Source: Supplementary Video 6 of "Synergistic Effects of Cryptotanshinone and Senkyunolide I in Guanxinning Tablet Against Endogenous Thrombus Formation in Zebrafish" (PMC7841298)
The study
The authors use living zebrafish embryos, in which phenylhydrazine (PHZ) is used to induce thrombosis, to test Guanxinning Tablet, its two herbs and some of their compounds, filming labelled blood cells.

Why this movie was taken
It is the untreated control for the platelet series; companion movies show PHZ alone and PHZ after drug pre-treatment. The embryo is Tg(CD41:eGFP), in which platelets carry GFP (green). It is anaesthetised with tricaine and imaged live on an inverted fluorescence microscope, single panel. Embryos were raised in PTU to block pigment; by the treatment schedule they are about 4 days old. The methods give 50 frames/s and counting over 50 frames, which would make this file about 1 s of real time; no clock is printed. No scale bar. The authors counted platelets passing a chosen point of a vein, which is not marked in the frames.

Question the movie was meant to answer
How do labelled platelets behave in an untreated embryo, and how many pass along a vessel?

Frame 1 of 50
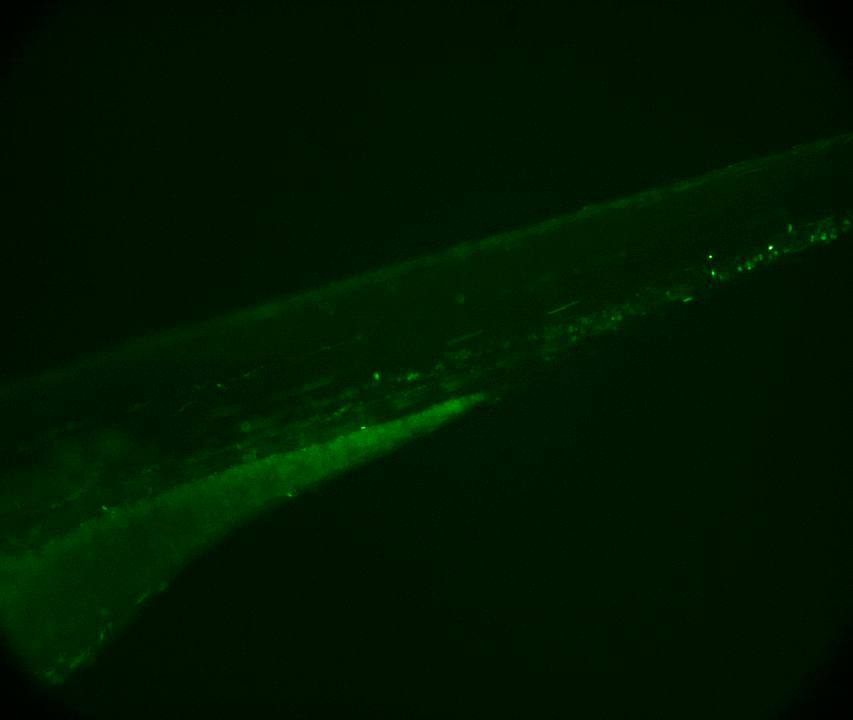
This is the trunk and tail of a living embryo about 4 days old, where the heart drives blood tailward through the dorsal aorta and it returns through the caudal and posterior cardinal veins beneath. Zebrafish platelets are thrombocytes, whole nucleated cells that circulate singly until vessel damage or activation makes them adhere and aggregate. The CD41 promoter marks them with GFP. In other work on this line, bright cells are mostly thrombocytes, while dimmer ones include blood stem and progenitor cells lodged in the caudal haematopoietic tissue, so not every labelled cell should be expected to flow.

The tapering, evenly glowing yolk extension, probably autofluorescent, points toward the tail. Behind its tip, labelled cells crowd along the ventral tail, where the haematopoietic tissue and caudal vein lie; others are scattered above the yolk extension. Just dorsal to this band, thin streaks parallel to the body axis are probably thrombocytes smeared by fast flow, perhaps in the artery, while round, sharp spots are slow or resident cells.

No drug has been given, so this embryo sets the baseline against which PHZ-induced loss of circulating platelets can be judged. One frame cannot prove flow, but I see no large, bright platelet mass filling a vessel.

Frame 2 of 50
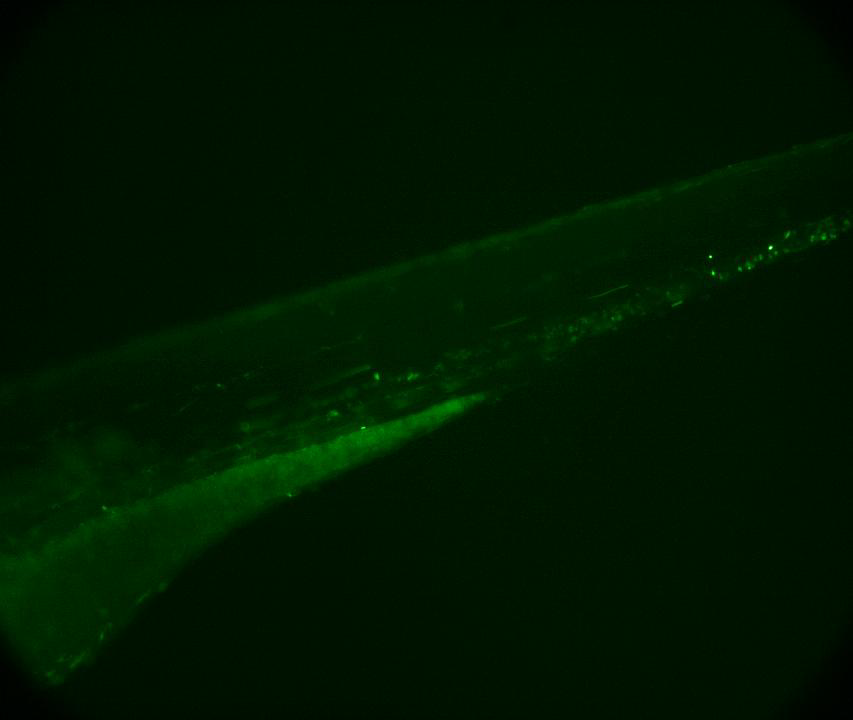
Blood is now carrying thrombocytes both ways along the body axis. Behind the yolk extension tip, the two CD41:GFP-labelled streaks above the haematopoietic band both reappear farther tailward, shifted by about the same distance and with the same one brighter. They are most simply the same two cells, and their direction supports the tentative placing of this lane in the dorsal aorta. Below them, a short bright streak on the ventral edge shifts slightly headward, as expected for slower venous return in the caudal vein, though one step is weak evidence.

Many cells in the caudal haematopoietic band, and the bright spots just dorsal to the yolk extension tip, keep their places while neighbours pass. They are probably lodged or tissue-resident rather than clotted, since blood still moves past them. A platelet count should therefore include only cells that cross the chosen point. The flowing cells remain separate, with no visible aggregate.

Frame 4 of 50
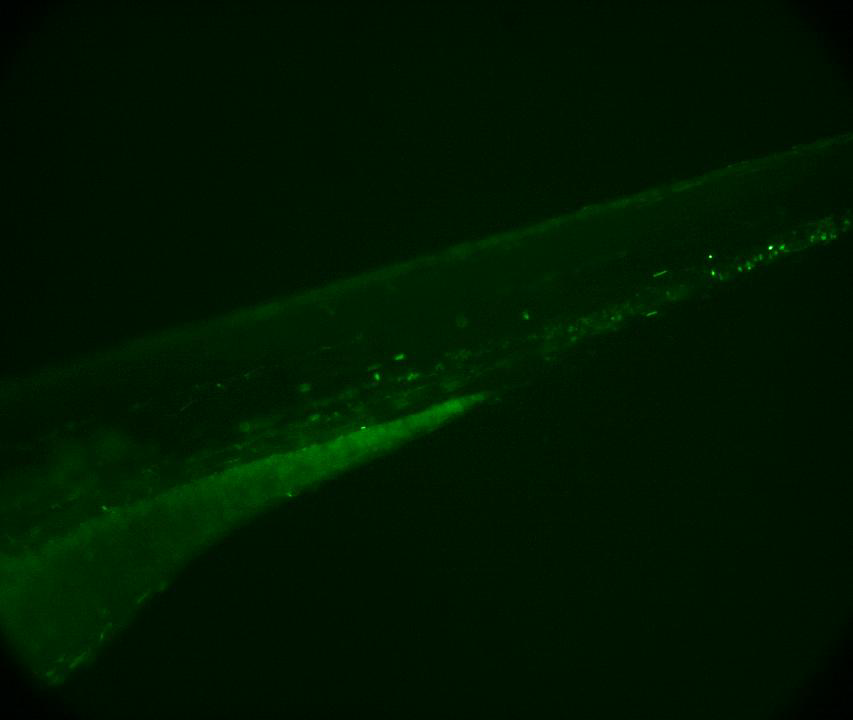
The arterial pulse is ebbing while venous return continues, which probably reflects the heart passing from systole into diastole. The bright thrombocyte in the dorsal lane makes a long tailward step, then one about half as long, and its streak shortens. A cell above the yolk extension slows at the same time, and hazier streaks nearby shrink to blobs. Slowing in several cells at once points to falling driving pressure rather than adhesion.

The dimmer trailing thrombocyte nearly halts as a compact, bright spot, its GFP light no longer smeared along a path. It shifts very slightly dorsally, so it may be at an intersegmental artery's mouth; that is a guess. A round spot is therefore not necessarily a resident cell.

The ventral thrombocyte keeps moving headward in roughly equal steps, strengthening the caudal vein reading. Such damped venous flow suits platelet counting.

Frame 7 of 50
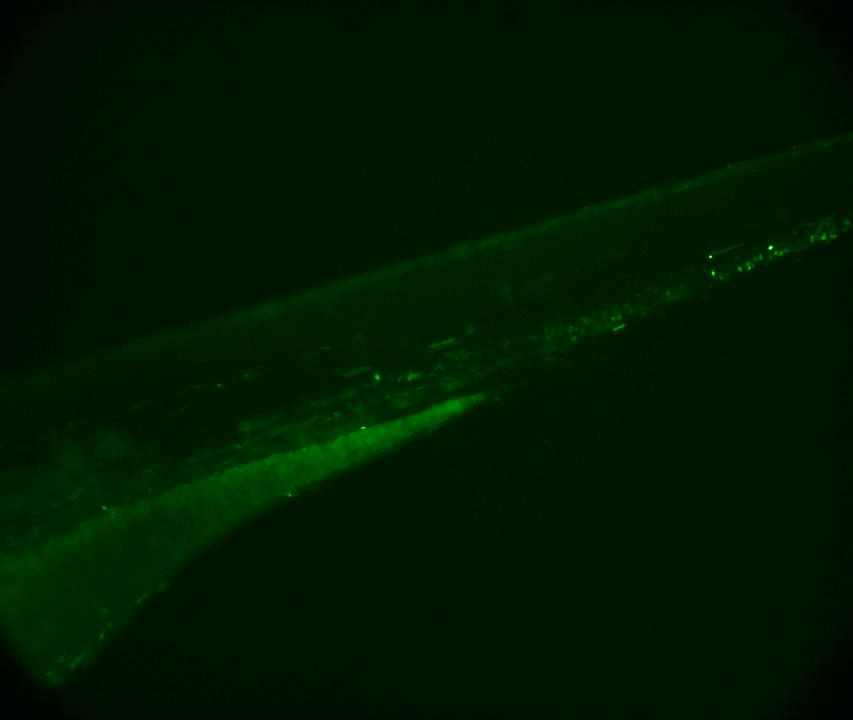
A new arterial pulse is building, so the slowing seen before was the trough of a heartbeat and not arrest. The bright thrombocyte in the dorsal lane takes successively longer tailward steps, and its streak lengthens. The cell above the yolk extension and a hazier one behind it speed up at the same time, mostly in the last frame. This shared acceleration is what rising aortic pressure would produce.

The nearly halted trailing thrombocyte did not adhere: it leaves dorsally and slightly headward, growing dimmer and stretched. That supports the guess that it was entering an intersegmental artery, which follows the slanted somite boundary; its fading probably means it is leaving focus. A second, hazy cell creeps ventrally and tailward, perhaps draining through an intersegmental vein.

The ventral thrombocyte continues headward in nearly equal steps, so little of the pulse has reached the caudal vein. Far down the tail, a thrombocyte that had slid ventrally from the level of the aorta into the haematopoietic band barely moves among the resident cells, perhaps waiting where a side vessel joins slow venous flow. No aggregate forms.

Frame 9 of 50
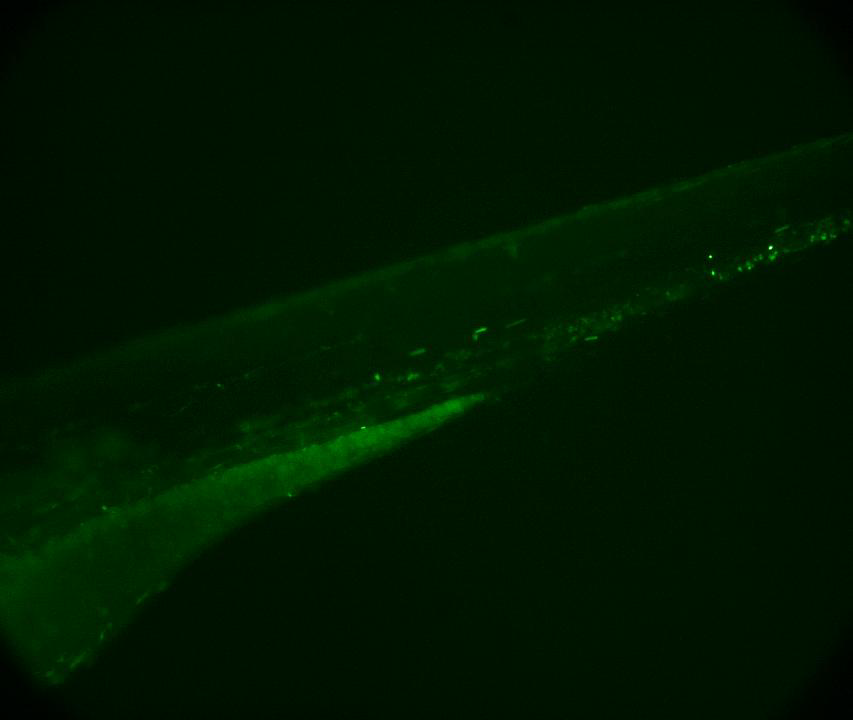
The arterial pulse has passed its crest and is ebbing again. The bright thrombocyte in the dorsal lane still moves tailward, but its second step is little over half its first and its streak contracts. The hazier cell above the yolk extension slows more mildly in the same order, so falling aortic pressure again explains this better than adhesion. If another trough follows, the cycle will span only about six to eight frames. At 50 frames/s that would be about twice the 3.5 beats/s reported for 4-day larvae (PMC9251365), so the true frame rate is probably lower.

A hazy cell crosses the trunk muscle dorsally to just beneath the dorsal margin. It continues the path of the thrombocyte that paused and left the aorta, so it is probably the same cell, climbing an intersegmental artery.

Just beyond the yolk extension tip, flowing cells overlap the hazy cell that was creeping ventrally, making a hooked signal; another streak lies farther tailward, so this is not evidence of clotting. Caudal vein flow stays nearly even, and the stalled thrombocyte far down the tail begins to creep headward, so it had not stuck.

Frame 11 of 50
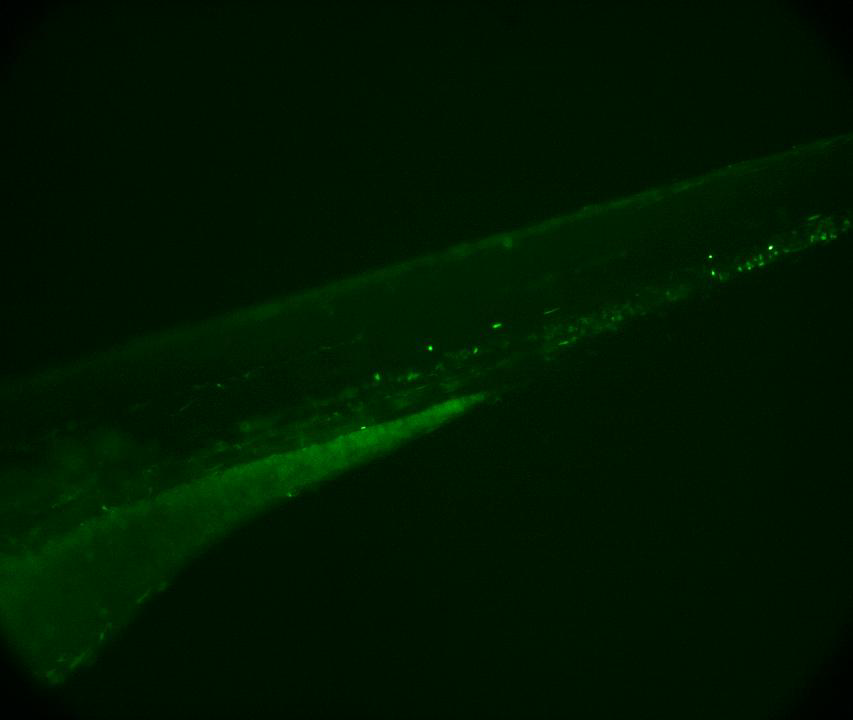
The arterial pulse is falling into a second trough. Thrombocytes in the dorsal lane all take shorter tailward steps, near the yolk extension tip and far down the tail alike. The cell above the yolk extension slows most, becoming a compact, bright spot that barely moves in the last frame. It may be near the vessel wall or a side branch; since the earlier halted cell moved on, this is not yet adhesion. Trough to trough now spans about six frames. If the heart beats 2–3.5 times/s, the recording rate would be roughly 12–21 frames/s and the file nearer 2.4–4 s.

The hooked signal resolves into two cells: one continues along the artery while the other moves ventrally, strengthening the intersegmental vein reading. The hazy dorsal cell now edges headward beneath the dorsal margin, perhaps entering the dorsal longitudinal vessel.

The caudal vein thrombocyte also slows by about a quarter, so some pulse may reach the vein, though one cell is thin evidence.

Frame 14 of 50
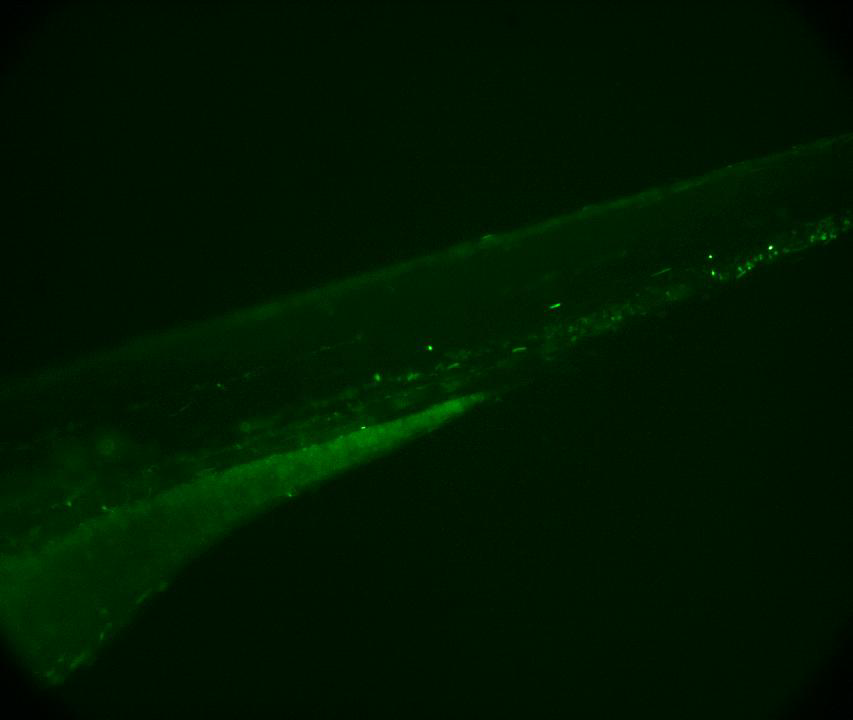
Another heartbeat drives the arterial column tailward, but the compact thrombocyte above the yolk extension does not go with it. It stays fixed through the whole upstroke, so low pressure alone no longer explains its halt; it may sit in still flow at a branch mouth or be briefly held at the wall. The bright cell ahead of it, separated from the hook, takes its longest step midway through the interval, then shortens both step and streak in the last frame. A dimmer thrombocyte farther tailward speeds up and slows in the same order, so both are following aortic pressure. This crest comes about five or six frames after the last.

The cell that was descending towards the veins now turns headward and accelerates just dorsal to the yolk extension tip. This is the best support yet that an intersegmental vein delivers it into the venous trunk, probably where the caudal vein becomes the posterior cardinal vein. The ventral thrombocyte also keeps moving headward.

The hazy dorsal cell continues headward along the dorsal margin, fitting a dorsal longitudinal vessel. No aggregate forms.

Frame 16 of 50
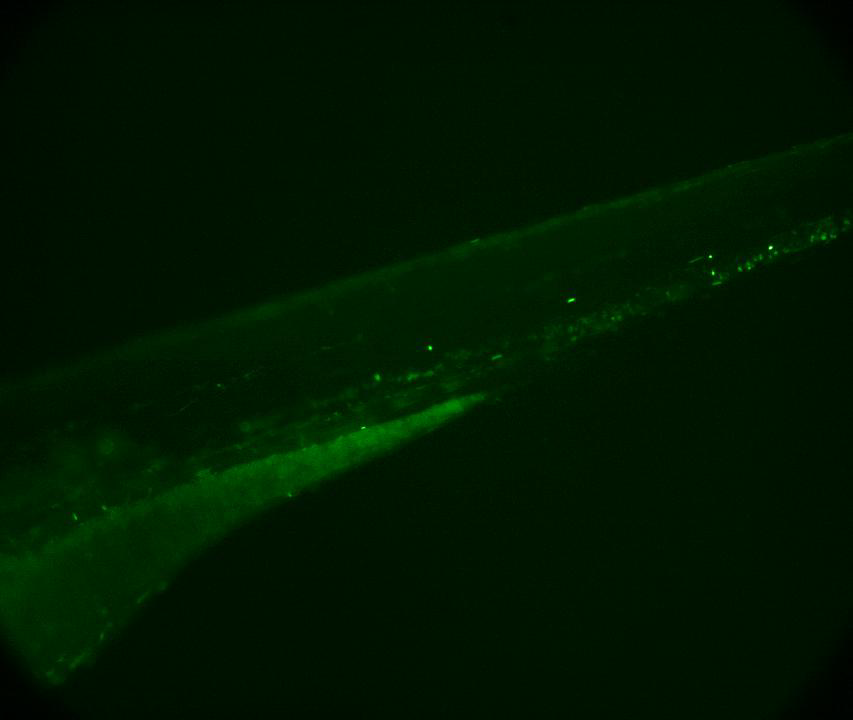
The arterial pulse has fallen into its third trough, about five to six frames after the last. The bright thrombocyte in the dorsal lane takes two short tailward steps and becomes compact, while the dimmer cell farther down the tail also slows. The thrombocyte above the yolk extension is still parked. Blood keeps passing it and nothing gathers on it, so this is a single held cell and not a growing thrombus. The hazy cell under the dorsal margin takes a smaller second headward step, so the pulse may reach that small vessel, though one dim cell is weak evidence.

The venous side is steadier. The thrombocyte just behind the yolk extension tip takes two fairly similar headward steps, while another, far down the tail, slides headward beneath a pair of stationary CD41:GFP-labelled cells. This is the cell that had stalled in the haematopoietic band, now flowing freely, so neither its stall nor the lodged pair blocks the caudal vein.

Above the anterior yolk extension, a cell moves ventrally in even steps, perhaps through a small gut vessel or an intersegmental vein. No aggregate forms.

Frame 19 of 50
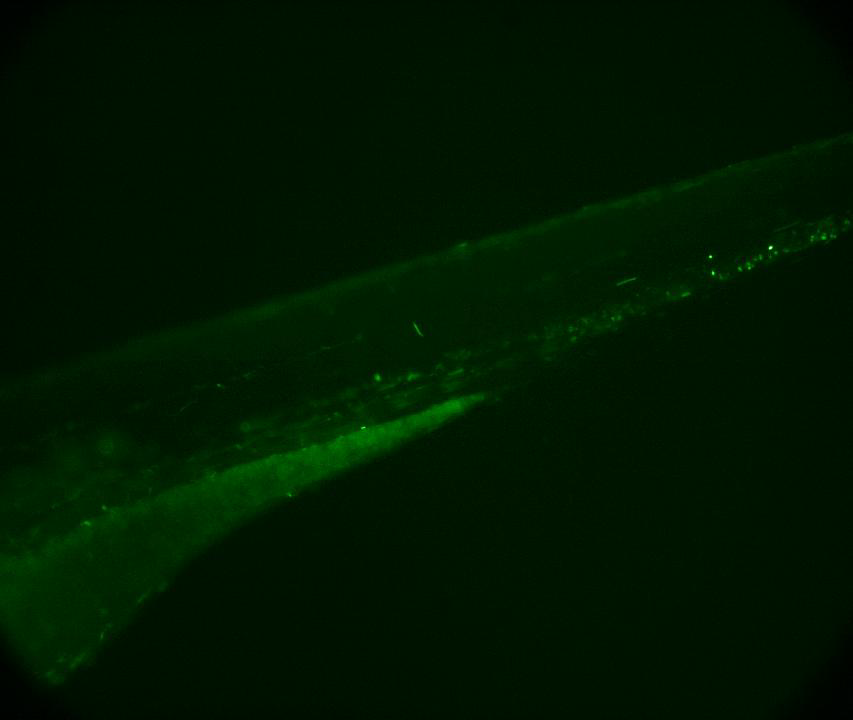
The next heartbeat is reaching the trunk, five to six frames after the last upstroke. In the dorsal aorta the bright thrombocyte first takes a short tailward step, then two about twice as long, and its streak lengthens.

The parked thrombocyte dorsal to the yolk extension is released. It holds still for one more step, then heads dorsally and slightly headward as a stretched streak, as the earlier cell did. A second pause and release along such a slanted path strengthens the intersegmental artery reading. It had stayed put for about eight frames, longer than one beat, and the previous upstroke did not move it. Low pressure is therefore not enough: it may have sat in still flow at the branch mouth, squeezed through a narrow opening, or stuck loosely and briefly.

Venous return is smoother: the thrombocyte behind the yolk extension tip speeds up only gradually headward, while the one farther down the tail barely changes pace.

The cell above the anterior yolk extension now creeps tailward along its dorsal edge. That favours a gut vessel over the intersegmental vein I also offered. No aggregate forms.

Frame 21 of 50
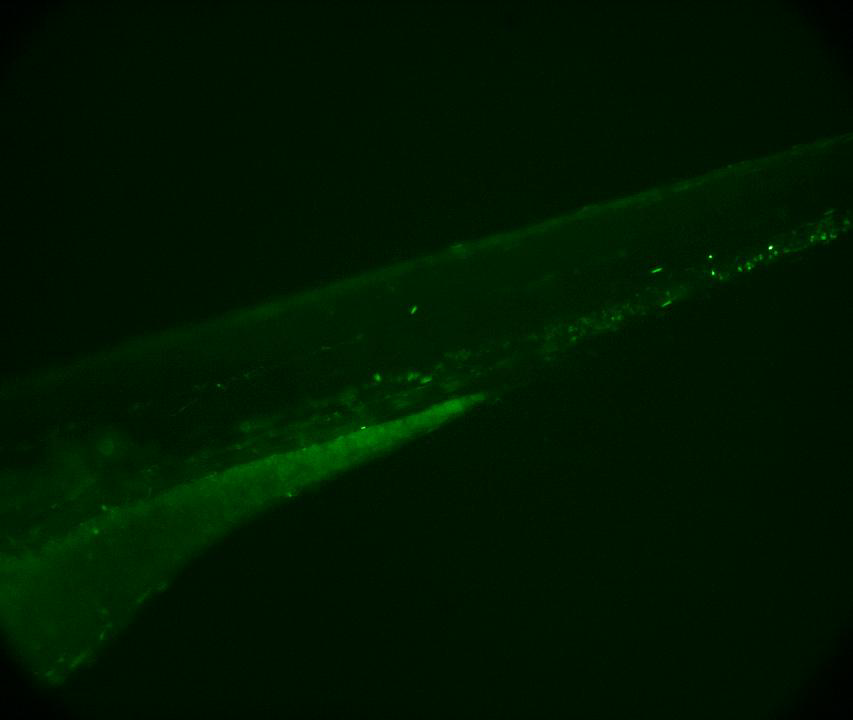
The arterial pulse has crested and is ebbing, on its beat of five to six frames. The bright dorsal-lane thrombocyte takes a second tailward step about two-fifths shorter than its first, and its streak contracts.

The branch thrombocyte slows with it but keeps climbing, and its path turns a corner: heading dorsally and headward at first, it stands upright, then tilts dorsally and tailward. Somite boundaries in zebrafish are chevrons pointing headward, so a cell following one would turn this way near the horizontal myoseptum. This is the strongest evidence yet that it is in an intersegmental vessel, and flow away from the aorta makes that vessel an artery.

The caudal vein is less pulsatile but not pulse-free. The thrombocyte nearer the yolk extension tip shortens its headward step by about a quarter, while the one farther down the tail holds its pace. The probable gut-vessel cell moves tailward and ventrally onto the yolk extension's flank, shortening its step; a subintestinal vessel is possible. Lodged cells stay put, and no aggregate forms.

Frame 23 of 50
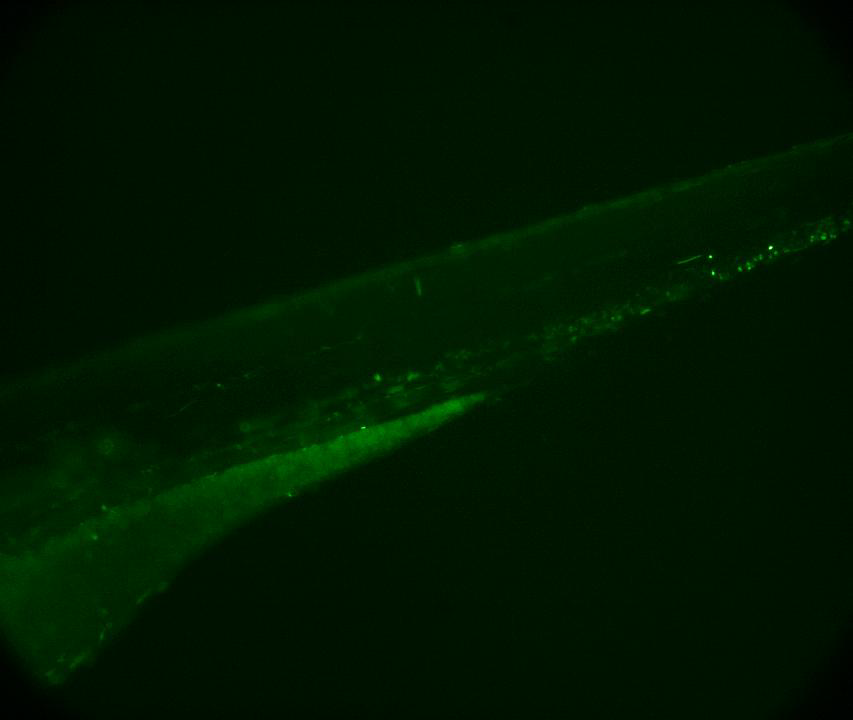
The arterial system has gone through another trough and a new heartbeat is pushing the column tailward, about five to six frames after the last upstroke. The bright dorsal-lane thrombocyte takes one short tailward step, then one about twice as long, and its streak lengthens. The thrombocyte in the probable intersegmental artery does the same as it climbs almost straight dorsally towards the dorsal margin. This matched slow-then-fast timing in trunk and branch shows that the pulse reaches the small vessel. Its path no longer tilts tailward as much, so the chevron fit is looser than I suggested, though the dorsal course still fits.

At the dorsal margin, the hazy cell that had been running headward in the dorsal longitudinal vessel is now almost still, even as the pulse rises. It may lie where opposing streams meet or at the mouth of a descending vessel; that is a guess.

The caudal vein thrombocyte farther down the tail does not share this surge and keeps similar headward steps. The one behind the yolk extension tip slips headward beneath stationary labelled cells, becoming hazier, so those cells do not obstruct its route.

The probable gut-vessel cell barely creeps ventrally. No aggregate forms.

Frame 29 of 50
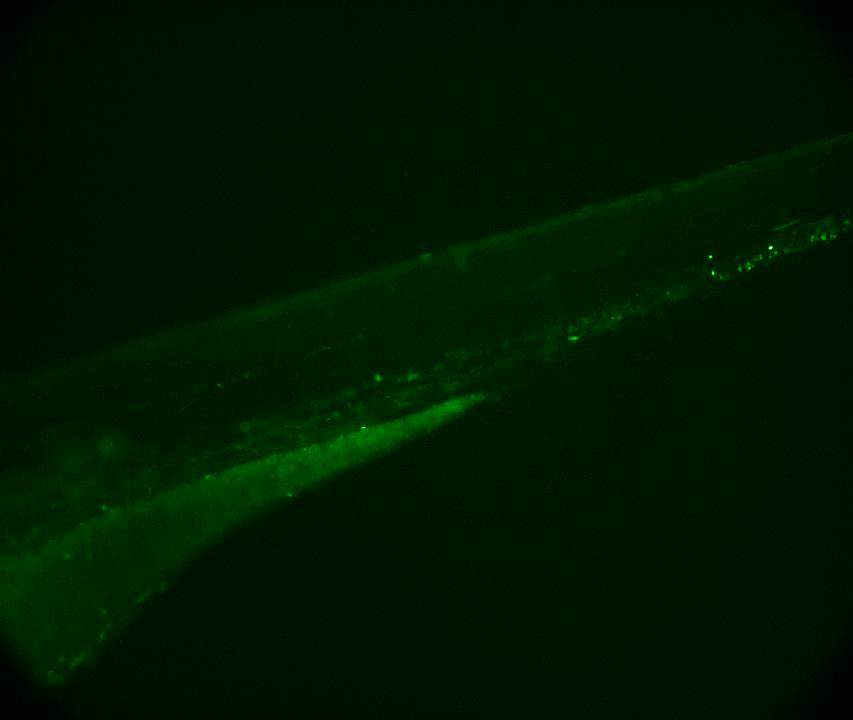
The aorta completes another beat while the caudal vein keeps draining with a weaker pulse. The bright thrombocyte in the dorsal lane takes its longest tailward step first, passes the stationary pair without catching, shortens to about a third of that step at the trough, then speeds up again as its streak lengthens. Upstroke to upstroke is again five to six frames, so the heart appears regular.

The thrombocyte in the caudal vein always moves headward, but its steps are not constant: they rise by nearly half, reaching their longest about two frames after the aortic surge, then fall back. A delayed, smaller pulse would look like this, though unevenness of the vessel could contribute. It brightens at the end, perhaps overlapping a resident cell.

The intersegmental thrombocyte reaches the dorsal margin and fades. A spot then appearing just tailward is probably the same cell, now running tailward in the dorsal longitudinal vessel. The hazy cell that had halted at the margin lets go and sinks ventrally, starting down a probable intersegmental vein. This is the thrombocyte that left the aorta first, so one cell now links artery, dorsal vessel and vein. No aggregate forms.

